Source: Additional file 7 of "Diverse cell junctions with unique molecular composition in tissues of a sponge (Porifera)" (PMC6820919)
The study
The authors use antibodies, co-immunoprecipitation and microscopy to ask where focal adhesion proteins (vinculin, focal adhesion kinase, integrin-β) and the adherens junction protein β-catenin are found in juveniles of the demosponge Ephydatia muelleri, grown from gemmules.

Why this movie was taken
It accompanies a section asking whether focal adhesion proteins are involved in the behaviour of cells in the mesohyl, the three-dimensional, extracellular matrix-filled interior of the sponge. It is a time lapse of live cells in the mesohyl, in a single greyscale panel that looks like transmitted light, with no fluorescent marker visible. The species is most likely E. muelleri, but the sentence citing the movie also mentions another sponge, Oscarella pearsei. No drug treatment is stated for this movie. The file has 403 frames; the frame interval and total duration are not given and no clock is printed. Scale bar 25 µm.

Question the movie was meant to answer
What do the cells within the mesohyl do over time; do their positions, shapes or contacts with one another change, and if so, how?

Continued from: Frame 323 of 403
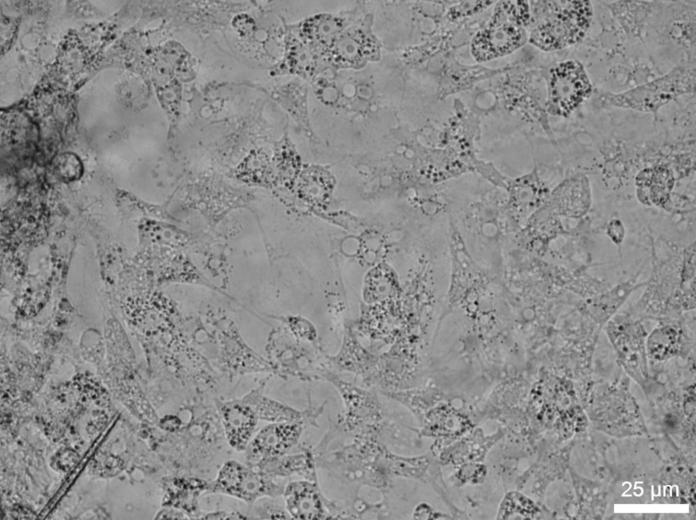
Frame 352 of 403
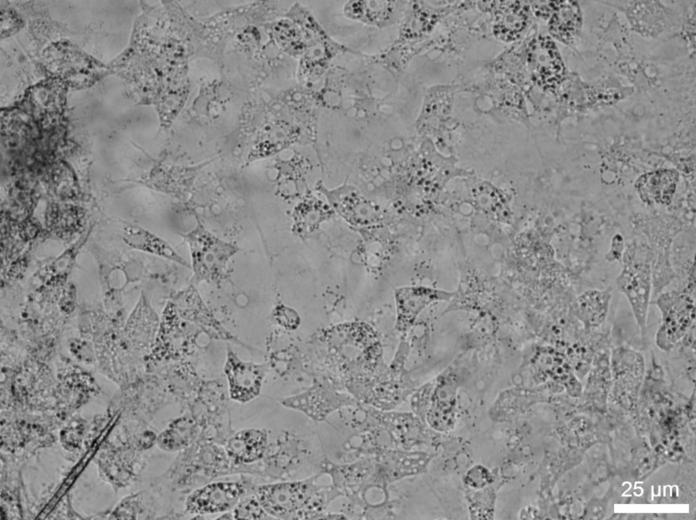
The mesohyl cells break up crowded groups, yet separating cells can keep a narrow contact. Beside the dense tissue mass, a clump of granular and paler cells divides into a spindle and an archaeocyte; a gap widens between their bodies while pointed ends still meet. Adhesion probably concentrates at the tips as the rest of the junction lets go.

The central group also splits. Its lower archaeocyte spreads and shifts several micrometres, while the upper granular cell is compact before stretching into an angular shape with concave edges, suggesting tension between several anchors.

An archaeocyte near the spicule leaves its partner, becomes polygonal and moves about 15 µm into matrix, pointing toward a pale process it may be contacting. The pale end-to-end column broadens, then gives way to a sharp-tipped cell, so that pairing was brief. In the upper mesohyl, the trio loses one member, whereas its other two shift into a loose chain with different granular cells: separation again feeds regrouping.

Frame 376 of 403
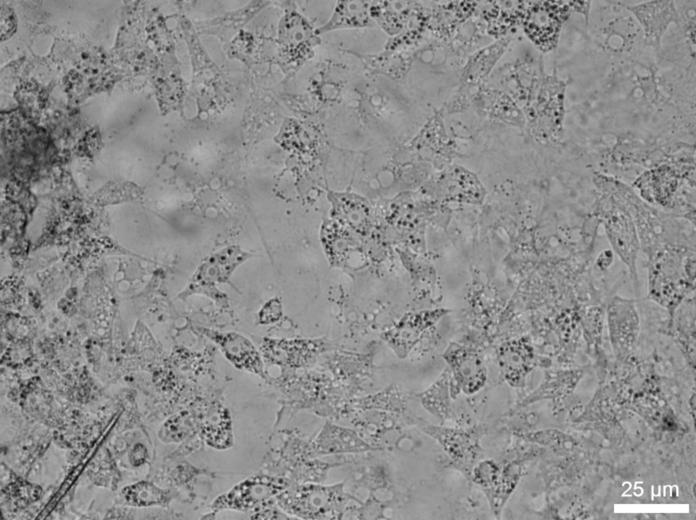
The mesohyl cells reverse direction without reshaping their surroundings. The spindle that met an archaeocyte at its tip slides back about 15–20 µm into the dense tissue mass, its process stretching out behind it. The contact parts, yet the thin process persists briefly, so that rear end probably grips matrix or pinacocytes. The freed archaeocyte elongates between pointed ends but travels little.

The angular cell with concave edges draws in its lower arm, arches, then straightens into a compact wedge. This supports several anchors under tension, with one released and actomyosin probably reshaping the body.

Other cells meet. The archaeocyte that entered the matrix near the spicule curls and elongates as a granular cell flattens and advances toward it, leaving them almost end-to-end. Below, two granular cells close a gap of roughly 10 µm and pack side by side. The central chain gathers into a compact cluster with a smooth outer margin, probably as cortical tension and cell–cell adhesion outweigh its outward attachments. Given earlier break-ups, this need not be lasting.

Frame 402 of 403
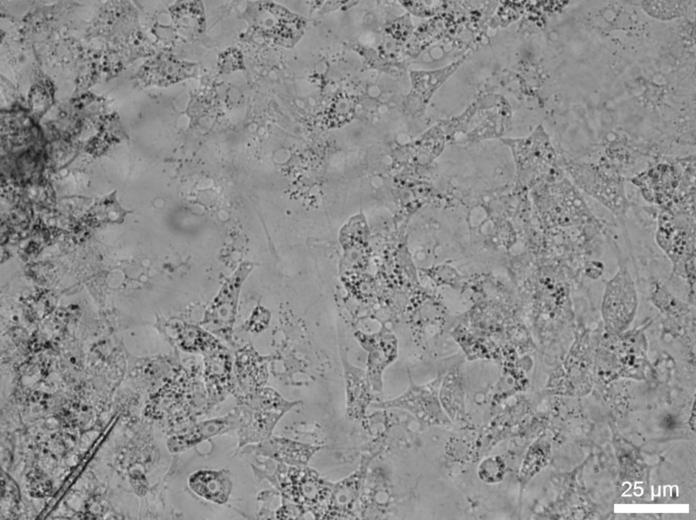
The mesohyl cells are still trading contacts as the movie ends, with no stable arrangement reached. The freed archaeocyte near the dense tissue mass draws in its side arms, narrows, and moves about 14 µm to join the granular cells below, its opposite end still pointed. Losing several anchors while keeping one at each end probably lets actomyosin tension pull it along a single axis.

The granular pair beside the spicule spreads and merges with the cells above, then an elongated cell is left apart beneath them. The central cluster lasts, but its smooth outline stretches into a column as the compact wedge rounds, moves about 15 µm to its lower end and lengthens, showing again that cells can rearrange without separating. In the upper tissue, a chain of cells now arches around a rounded matrix gap.

Overall, most mesohyl cells change position, shape and partners through repeated, reversible attachments. The movie cannot tell whether focal adhesion proteins, β-catenin or other molecules mediate them.

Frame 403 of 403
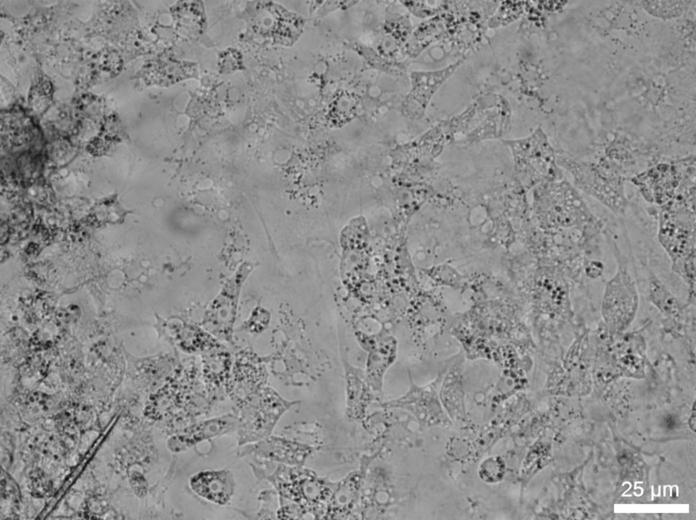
The mesohyl cells make no resolvable change of partner in this single frame step. The archaeocyte joined to the granular cells keeps its pointed end and its contact below, the elongated cell beneath them stays separate, and the central column and the cells arching around the matrix gap hold their outlines. Attachments therefore outlast one frame, and the exchanges described earlier build up over many frames as gradual crawling and release.

The crowded tissue beside the spicule is no exception. Its granule-packed cells shift by about 0.2 µm in this step and everywhere by less than 1 µm, the same as in the step before, against about 1 µm over the last five frames. The granules thus mostly move along with their slowly crawling cells, with no sudden streaming and no cell sliding quickly over another. Without a stated frame interval, neither contact lifetimes nor crawling speeds can be given in real time.

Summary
The mesohyl works as a population of mostly motile, individually moving cells in a matrix between epithelia. Granular cells, many probably archaeocytes by their large nucleus and nucleolus, extend a tip or broad front, move, draw in a tail, pause in compact form and repolarise. Actomyosin and reversible adhesion probably drive this cycle. Times are frame numbers, as no interval is given; moving cells cover roughly 0.5–1.4 µm per frame.

From frames 1–69, cells leave neighbours, round up and crawl again. By frame 132, a granular cell has completed a cycle of leaving, travelling and rejoining. From frames 151–220, tails, tethers and pale strands stretch and release, and the central archaeocyte parts from a small lobe. Frames 239–323 show repeated regrouping, including that same archaeocyte meeting and leaving a second one, the split of an archaeocyte column and travel by a pale cell. From frames 352–403, groups divide and reform. The spicule stays fixed while the initial central pale network is replaced by new cell arrangements, without a stable endpoint.

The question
The movie answers this partly. It shows clearly that mesohyl cells change position, shape and contacts. Compaction and repolarisation are clear at frames 44–96; detachment, crawling and rejoining at 116–132; swivelling without separation at 202; and reversible grouping at 258–300. Contacts range from brief touches to pairs that move while joined. Some cells therefore crawl along neighbours, and others cross open areas alone, probably gripping matrix or pinacocytes. Not all travel: one large granular cell ends only about 13 µm from where it began while its neighbours come and go.

It does not show which surface bears traction, or whether vinculin, FAK, integrin-β or β-catenin is involved. Speeds and contact lifetimes cannot be given in real time, and some identities between sampled frames are inferred.

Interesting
1. The long pale strand disappears by frame 202 without collapse of the gap's far borders. Strands may carry little tension, or cells may have other anchors. Confidence is moderate; laser-cutting strands and measuring recoil, with and without myosin inhibition, would test this.

2. A fine, slightly curved thread appears in open matrix by about frame 270 and can be found again near the same place up to the end, shifting only a few micrometres while cells around it rearrange. It could be a collagen fibre guiding cells, or a stranded retraction fibre. Its persistence is fairly clear, its identity uncertain; membrane labelling with collagen imaging would separate these.

3. Vesicle clusters attributed to pinacocytes are not strictly stationary. One, followed by a single dark granule, drifts about 16 µm in a steady direction over frames 1–293, near 0.06 µm per frame and at least several times slower than the crawling cells, while the spicule stays fixed. The pinacocytes probably creep slowly beneath or above the mesohyl, and the slow granular cell drifts at a similar pace in much the same direction, so it may be attached to them. That the cluster moves is fairly certain; that a whole pinacocyte moves is less so, since vesicles could shift inside a still cell. Mosaic membrane labelling and three-dimensional tracking would test both ideas.

